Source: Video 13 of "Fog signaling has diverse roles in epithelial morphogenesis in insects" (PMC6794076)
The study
The authors knock down components of the Fog pathway, known from Drosophila epithelial folding, in the beetle Tribolium castaneum and examine early embryonic development. Fog is a secreted ligand; Tc-fog is the beetle gene.

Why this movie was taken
It compares cell behaviour in the serosa, an extraembryonic epithelium, in a control embryo (left, labelled wildtype; controls were injected with GAP43-YFP mRNA alone) and an embryo with weak, partial Tc-fog knockdown (right, labelled Tc-fog RNAi; dsRNA injected into the embryo). GAP43-YFP (green) marks cell membranes. Dots are manually tracked serosa cells that lay at or near the boundary with the germ rudiment (future embryo plus amnion). Top panels: dots coloured by row, pink closest to the boundary. Bottom panels: same embryos, dots coloured randomly; white triangles mark scored intercalation (neighbour exchange) events between tracked cells. Maximum projections of one egg hemisphere; anterior left, ventral down. No clock or scale bar; the interval for this movie is not stated.

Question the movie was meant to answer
How do tracked serosa cells move and exchange neighbours over time, and does this differ, if at all, between the two embryos?

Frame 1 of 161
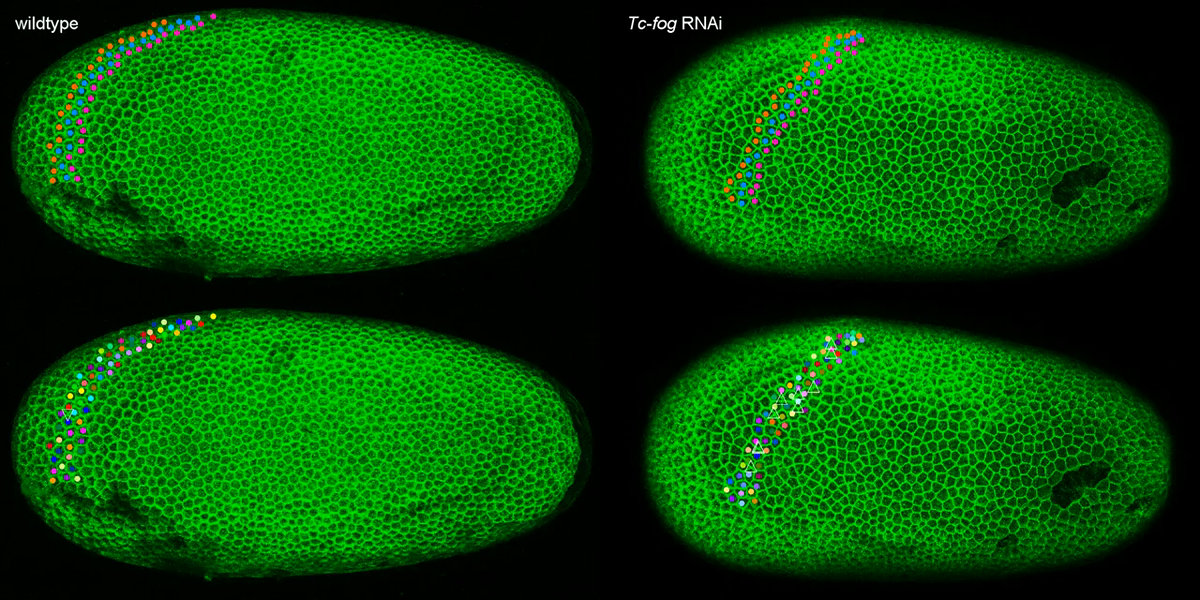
The blastoderm of each beetle egg is still one continuous epithelium over the yolk, before obvious spreading of the serosa. GAP43-YFP outlines closely packed polygonal cells. The tracked presumptive serosa cells form a coherent oblique band, three rows deep, running from the anterior-ventral side up to the dorsal side. Anterior-dorsal to it lies the rest of the serosa, and posterior-ventral to it the germ rudiment, which will form embryo and amnion.

In normal Tribolium development, serosa cells stop dividing, flatten and spread as the germ rudiment condenses and folds inward, until the serosa encloses it. The serosal edge must first stretch over the egg and later shrink around a closing ventral window, so border cells must change shape, exchange neighbours, or both.

In Drosophila, secreted Fog acts through G-protein-coupled receptors and Rho to activate actomyosin and drive apical constriction. Partial Tc-fog knockdown here asks whether this pathway also affects serosal rearrangement.

The rows are still orderly in both embryos, giving a baseline for later mixing. The knockdown's germ rudiment cells look about a fifth larger in area, but a difference in stage could explain that. About ten exchange marks already sit on the knockdown band and one on the control's, yet one frame cannot show an exchange.

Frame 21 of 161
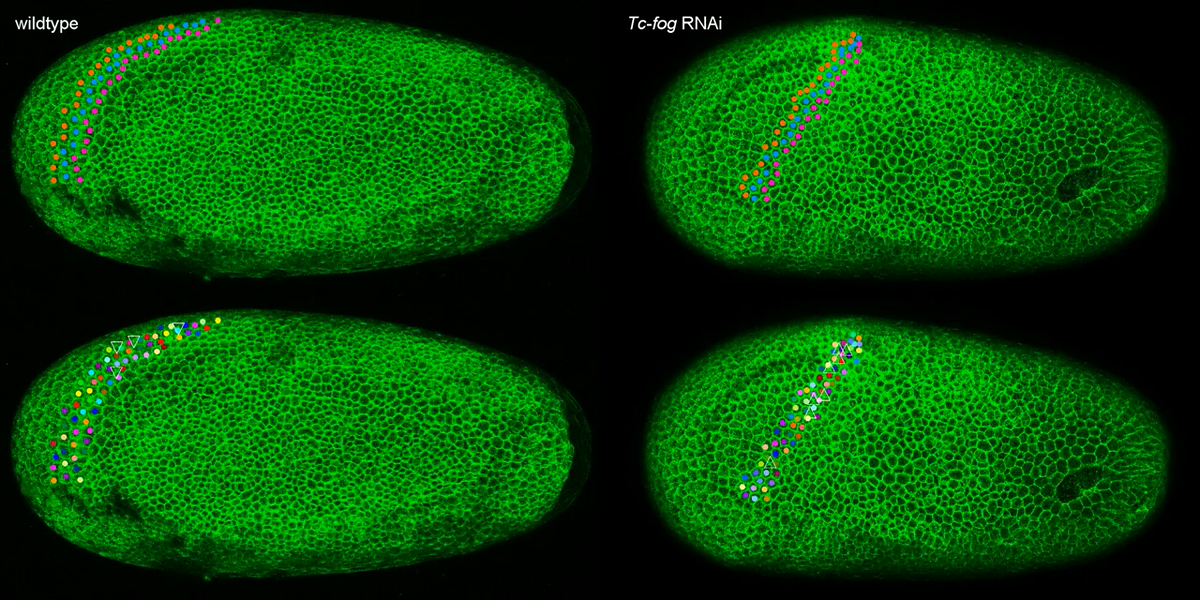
The control's germ rudiment is now separating from the serosa by dividing. From about frame 14 its cells become smaller and more numerous, with about half as many again in the same area by frame 21, while cells in and anterior to the tracked band stay larger. This fits the thirteenth division, which the germ rudiment undergoes and the serosa skips (PMC11274815), though individual divisions cannot be followed here. The knockdown's germ rudiment cells have begun to shrink but hardly increase in number, so this embryo is probably slightly younger or slower.

At the control's posterior pole, curved membrane lines and a slight flattening appear by frame 21, probably the first inward bending toward a posterior pit. In the knockdown, posterior cells instead elongate toward the pole, suggesting tension there; whether that reflects reduced Fog or stage is unclear.

The control's serosal border hardly moves. The knockdown's shifts slightly posteriorly at its ventral end and straightens. Exchange marks rise to about four in the control, mainly in its dorsal half, while the knockdown keeps about ten. Rows remain ordered in both, so these are local neighbour swaps without wholesale mixing.

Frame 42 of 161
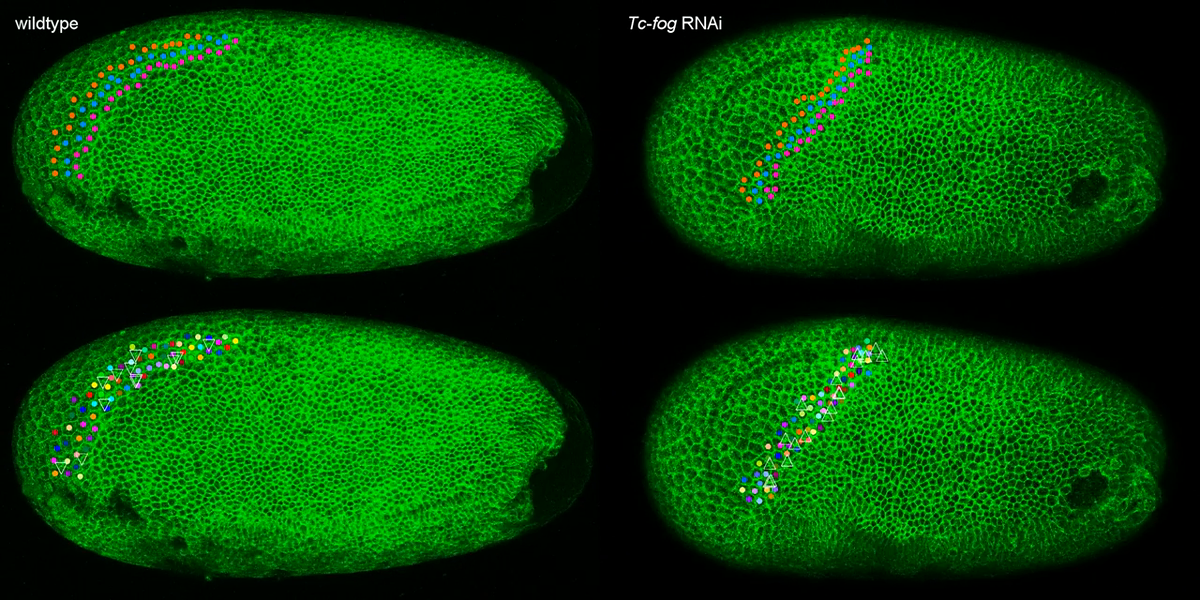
The control's germ rudiment now starts to fold at its posterior pole. The tissue first flattens and draws away from the egg's posterior end (about frames 28–31), then indents. By frames 39–42 a dorsal lip projects over the notch, and nearby cells align in curved rows around it. This is probably the posterior pit with the early amniotic fold, driven by apical constriction and condensation of the tightening germ rudiment.

The knockdown shows no such notch in this projection, although optical sections of the same embryo in a companion movie show a shallow dip at the pole at about this stage. Its stretched posterior cells bunch into a crumpled patch beside the persistent dark hole, which may be local damage. Its germ rudiment has now caught up in dividing: cells have become smaller and about 1.7 times as numerous since the start, so stage explains much of the earlier size contrast. Weakened constriction remains possible.

Flattening has barely begun in the tracked serosa. Control cells lie only about a tenth farther apart than at the start, and knockdown cells no farther. The border's dorsal end advances slightly posteriorly, most clearly in the control. Exchanges are now scored along much of both bands, about 12 in the control and 17 in the knockdown, yet the rows remain recognizable.

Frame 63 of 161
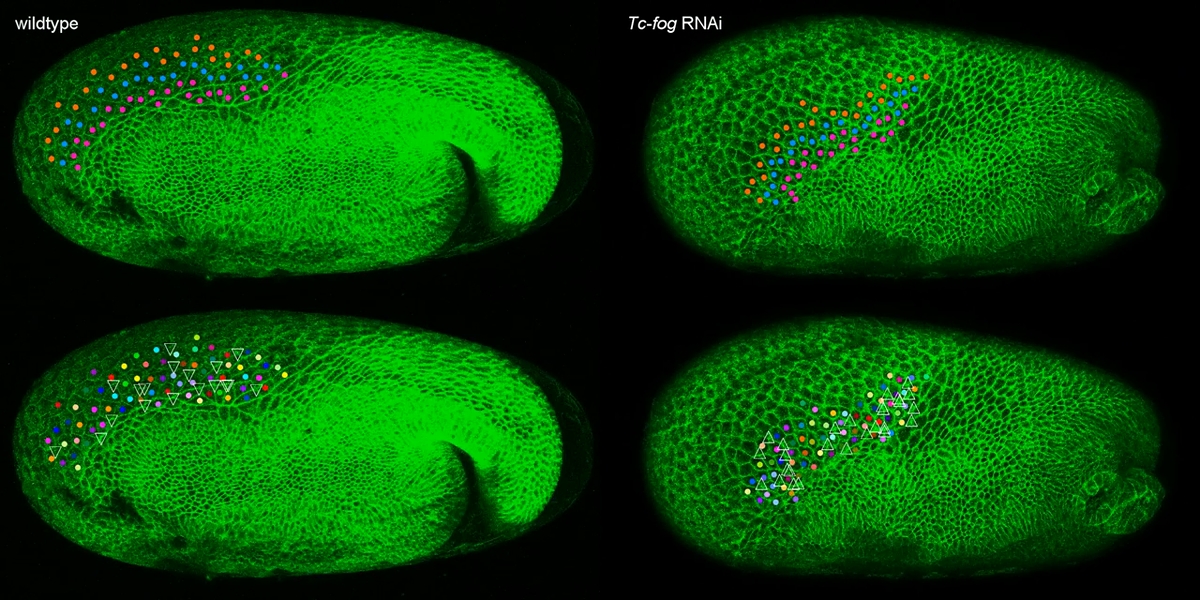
Both embryos are now folding their germ rudiment inward at the posterior pole. In the control, dorsal tissue advances around the pole and curls ventrally, and the shallow notch becomes a deep crescent-shaped cleft, with the largest change between frames 59 and 63. The advancing lip is probably the posterior amniotic fold. The strong membrane signal along its inner bend fits crowded, tall or overlapping cell layers, which a projection cannot separate.

The control's serosa is drawn posteriorly and ventrally. Its tracked cells enlarge and spread into a wider band, and cells along the dorsal border elongate parallel to it, suggesting tension along the edge.

In the knockdown, the crumpled tissue rounds into a bulge while a dark recess opens just dorsal to it from about frame 54. Sections of the same embryo in a companion movie show this recess as a deep infolding by frame 63, so inward bending is present but narrower and misshapen. The hole shrinks yet stays open on the bulge, so damage could contribute to the shape. Its serosa also spreads and its border's dorsal end moves posteriorly. Exchange marks reach about 25–30 in the knockdown at frames 45–63, clustering near the band's two ends, against about 15–19 in the control. Rows are still recognizable.

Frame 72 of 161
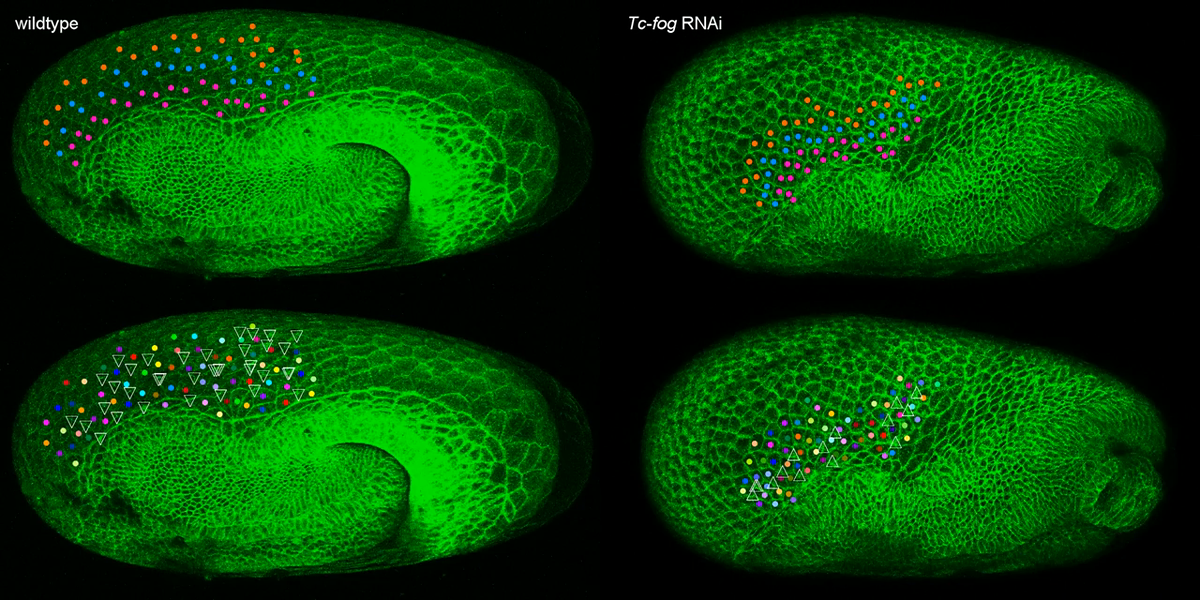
The control's posterior amniotic fold now sweeps anteriorly over the embryo, its rim advancing as a smooth crescent while the exposed germ rudiment shortens. The serosa moves with it. By frame 69 the small, crowded cells around the posterior pole give way to larger ones, and by frame 72 very large, thin-looking polygons lie there. This is too quick and directional for flattening alone; serosa is probably being pulled around the pole from the dorsal side while its cells also stretch. Behind the rim, elongated cells with strong membrane signal trace the serosal border, consistent with tension along it.

The control's tracked cells spread apart, and its exchange marks roughly double to about 30, all along the band. Rearrangement therefore accompanies rapid border movement, though rows remain recognizable.

In the knockdown, the cleft above the bulge deepens and nearby cells line up in curved rows around it, resembling the control's earlier notch. Its dorsal lip does not yet advance over the embryo, and the hole remains open on the bulge. The border moves little, and marks fall by about half, to roughly 14. The posterior infolding has therefore formed here, but the serosa is not yet following it around the pole.

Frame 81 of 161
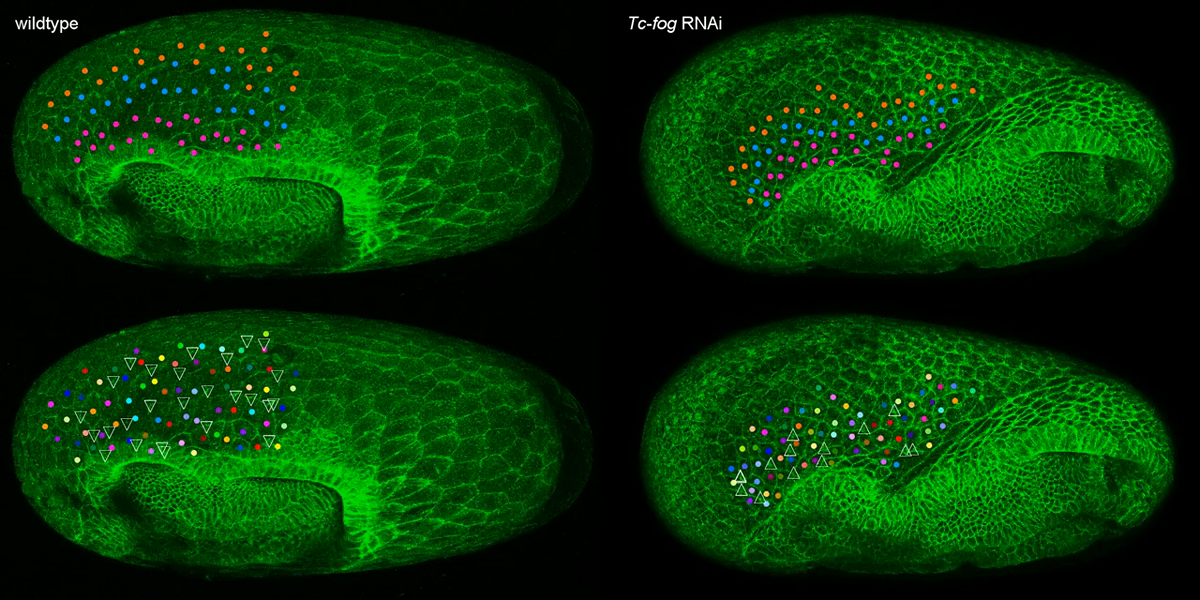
The control's serosa is now closing over the embryo from several sides. The posterior amniotic fold keeps moving anteriorly, the lateral border descends ventrally, and by frame 81 a lip has also risen at the head, so the uncovered germ rudiment is reduced to a ventral window. Behind the posterior rim, large serosa cells stretch toward the window while border cells bunch up. This suggests that the edge is contracting, probably through an actomyosin cable like the one myosin imaging shows in other Tribolium embryos (PMC7645651), and pulling the serosa with it. The tracked band makes its fastest ventral movement here, and the posterior end of its border row reverses, travelling anteriorly with the rim. Exchange marks peak at about 36 near frame 75, then fall to about 26 and become sparser in the most dorsal row, as expected if rearrangement concentrates near a shrinking rim.

The knockdown's posterior cleft extends anteriorly from about frame 75. Its dorsal lip lifts into a long ridge and begins to cover the bulge and its hole, so the ridge continues the earlier infolding. Serosa cells beside it elongate parallel to the border, suggesting tension, and the border kinks behind the head region. Its tracked cells spread posteriorly with about half the control's marks, though its border is at an earlier, unclosed stage.

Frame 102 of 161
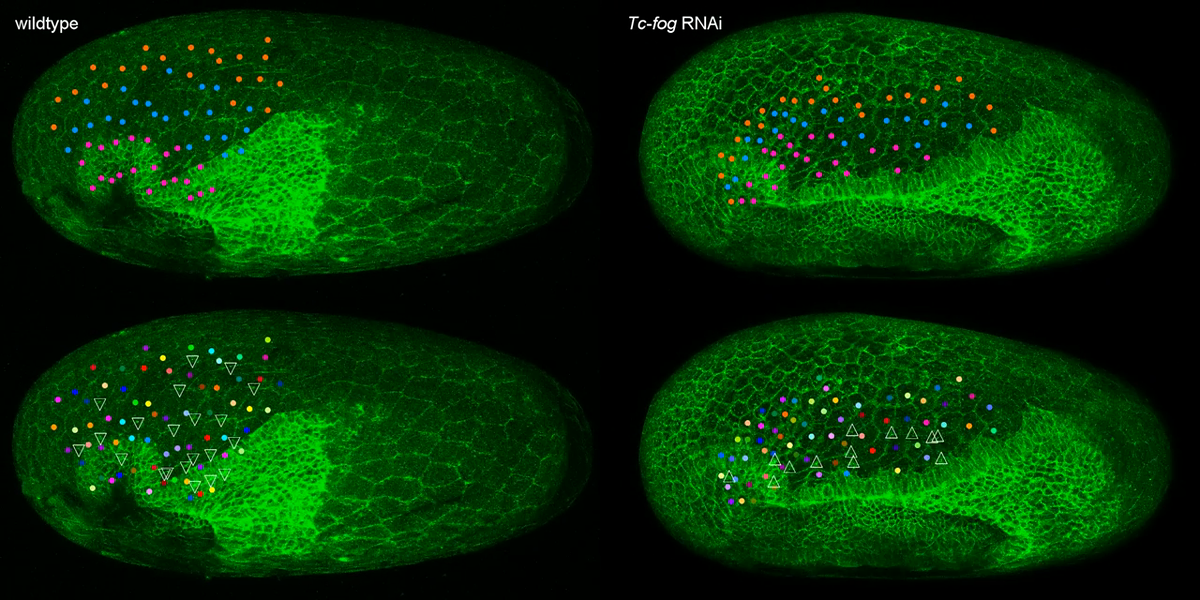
Both embryos are now drawing serosa over the germ rudiment, but the knockdown lags. The control's posterior rim travels anteriorly, reducing the ventral window to a small gap near the head. Behind it, a sharply bounded field of small cells becomes visible. Tracked serosa cells overlap its anterior edge and the head tissue, so this is probably folded germ rudiment or amnion seen through thinned serosa, which a projection merges into one layer.

The knockdown now carries its posterior fold around the pole. Its ridge sinks ventrally, then the rim rounds the pole rapidly between frames 93 and 99, bringing large, flat serosa cells behind it. A similar small-cell field spreads dorsally, but the window remains long. The delay in this embryo therefore lies mainly between forming the infolding and moving serosa over it, rather than in starting to fold.

The control's border row gathers beside the closing window, its posterior end retreating anteriorly by about a tenth of the egg's length, and many exchanges cluster there. The knockdown's tracked cells spread apart posteriorly while staying crowded near the head; fewer exchanges are marked (about 13 against 20), latterly including the posterior half. With closure less advanced, stage may explain part of that difference.

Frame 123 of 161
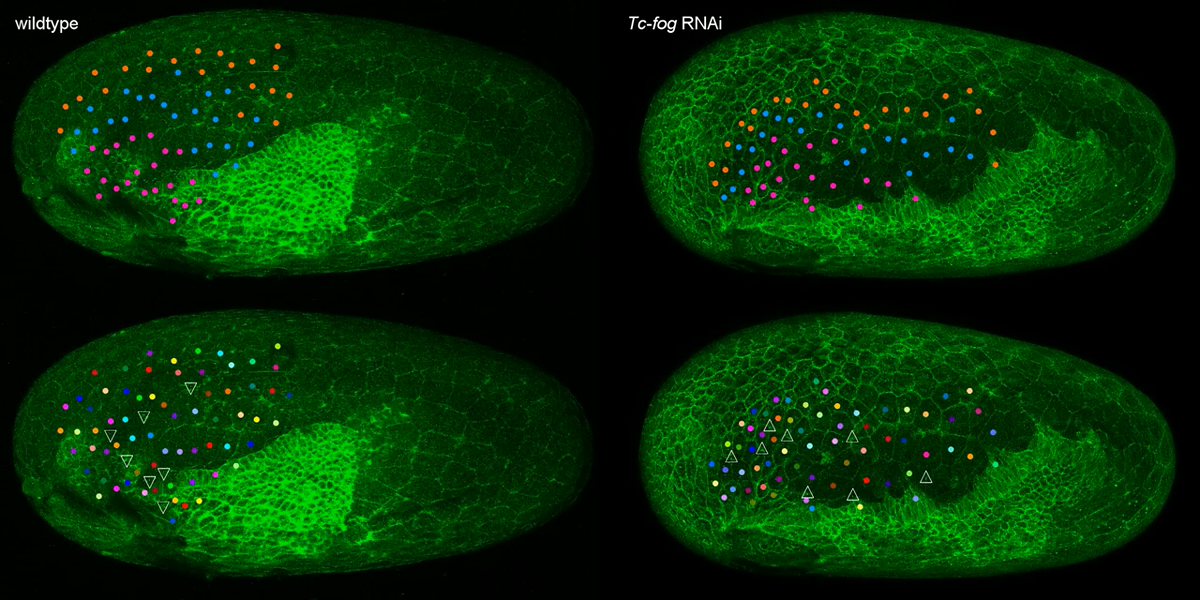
The knockdown now closes most of its serosal window. Its posterior rim moves anteriorly fastest just after frame 102 and then steadily, leaving a small opening below the head at frame 123 with germ rudiment cells still visible inside. Lateral tissue shifts ventrally, and elongated cells lie side by side along its edge, perhaps stretched by the contracting rim. The tracked border row draws anteriorly beside the opening, the reversal expected when a rim shrinks toward the head. Behind it, the small-cell field, probably folded germ rudiment or amnion beneath thin serosa, pulls ventrally. A thin strand at its dorsal corner stretches, breaks up at about frame 114 and is gone by 117, leaving an irregular margin, as if an attachment to neighbouring tissue had released.

The control's gap near the head narrows to a slit, and the small-cell field extends slightly posteriorly. Its exchange marks thin from about 20 to 7, as expected once the rim has little left to shrink. The knockdown's rise to about 17 at frames 111–114, including in its posterior half, then fall to about 8. Marks therefore rise again in the knockdown as its own border moves, which ties this wave of exchange to border movement: partial Fog loss leaves serosa cells able to exchange neighbours.

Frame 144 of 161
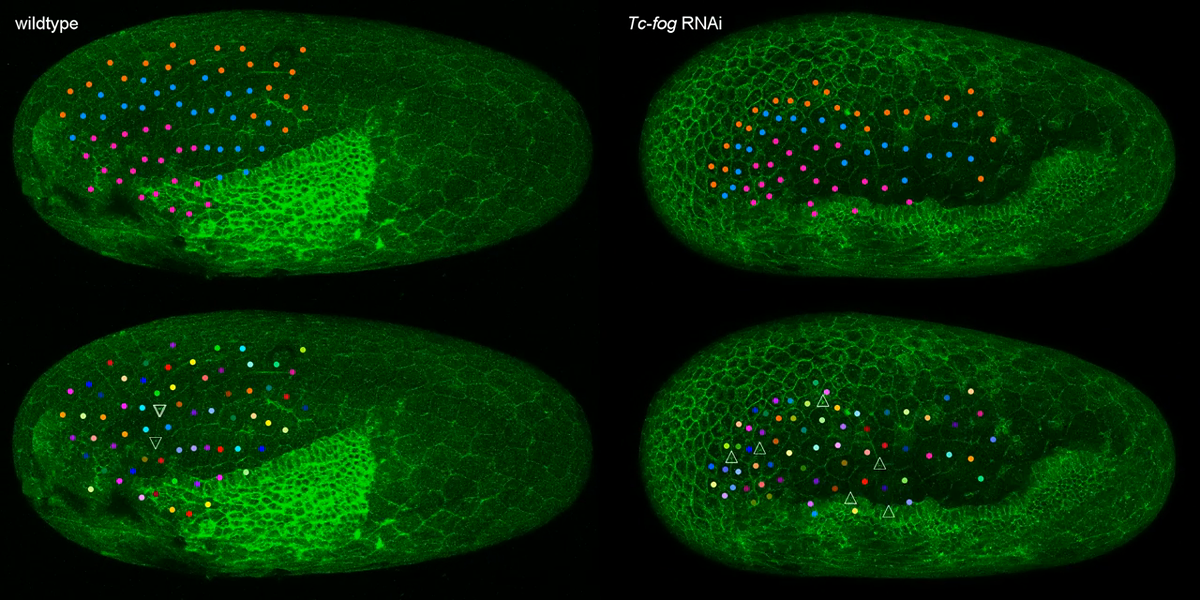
The knockdown's serosa now seals its window. The opening below the head shrinks through frames 123–129, fine stretched cells run toward it along the egg, and they converge on a dense membrane focus at frames 132–135, as expected when a contracting rim closes to a point. The tracked cells hardly move meanwhile.

Beneath them the small-cell field shifts back and forth. The pointed dorsal corner, joined to its surroundings by fine stretched lines near frames 126–130, rounds off by about 138. At that time the lateral margin pushes dorsally in peaks, then drops ventrally by 144. The margin slides past nearly stationary tracked cells, and sections of the same embryo in a companion movie show a thin outer layer with inner tissue separated beneath it at the posterior, so these are two layers. The germband and yolk are known to pulsate after window closure in Tribolium (PMC6047830), which probably explains the motion, with release of remaining attachments.

The control's field sharpens and extends slightly posteriorly, while tracked cells, mainly the dorsal ones, drift posteriorly and space out more evenly. Its exchange marks fall from about seven to two, fitting a nearly settled epithelium. The knockdown keeps about six, including new ventral ones, so local swaps continue after closure. Several marks persist in place across many frames, so mark numbers should not be read as counts of separate exchanges.

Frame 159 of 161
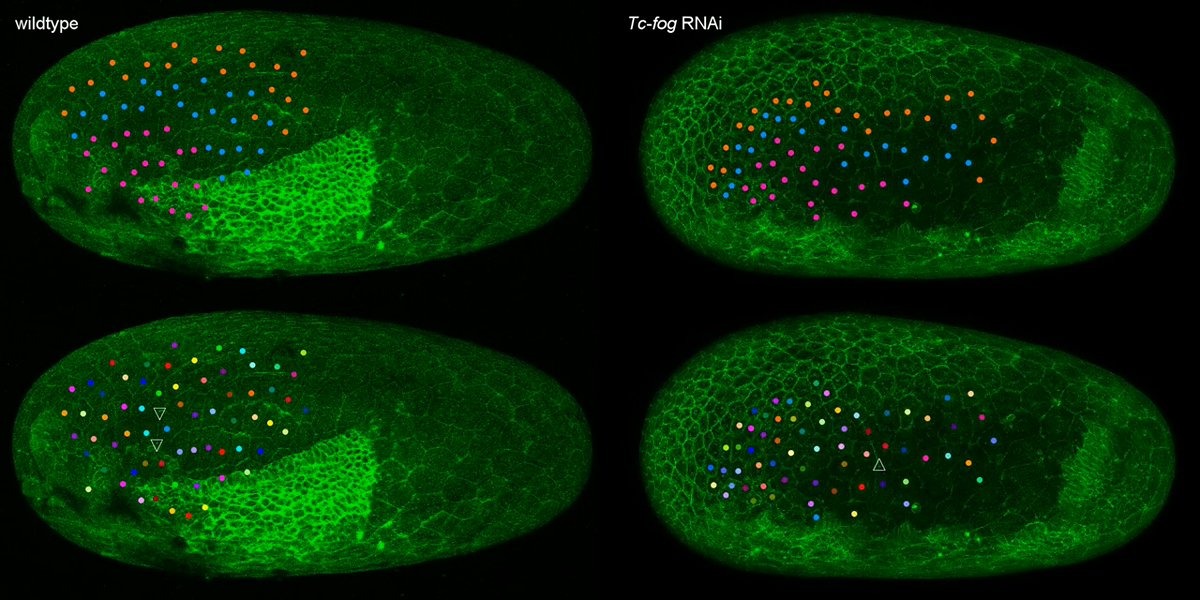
The knockdown's inner tissue is still highly mobile beneath a serosa that has nearly come to rest. Its small-cell field reaches dorsally near the posterior pole at frames 147–151, drops ventrally by 154–157, then reappears by 159 as a compact, straight-edged band near the pole. The lateral margin briefly forms peaks, then smooths and recedes ventrally. Tracked serosa cells hardly shift throughout, and sections of the same embryo in a companion movie show the inner tissue separated from a thin outer layer around the posterior pole. This back-and-forth fits the pulsatile germband and yolk movements known after serosal closure (PMC6047830), with elongation of the embryo possibly contributing.

The control cannot be compared over this interval: its recording ends at frame 147, and its last image, with two exchange marks, is held to the end. The knockdown's marks fall from six to one with no clear additions, so its serosa is settling too. Partial Fog loss did not prevent the tracked cells from spreading and exchanging neighbours here.

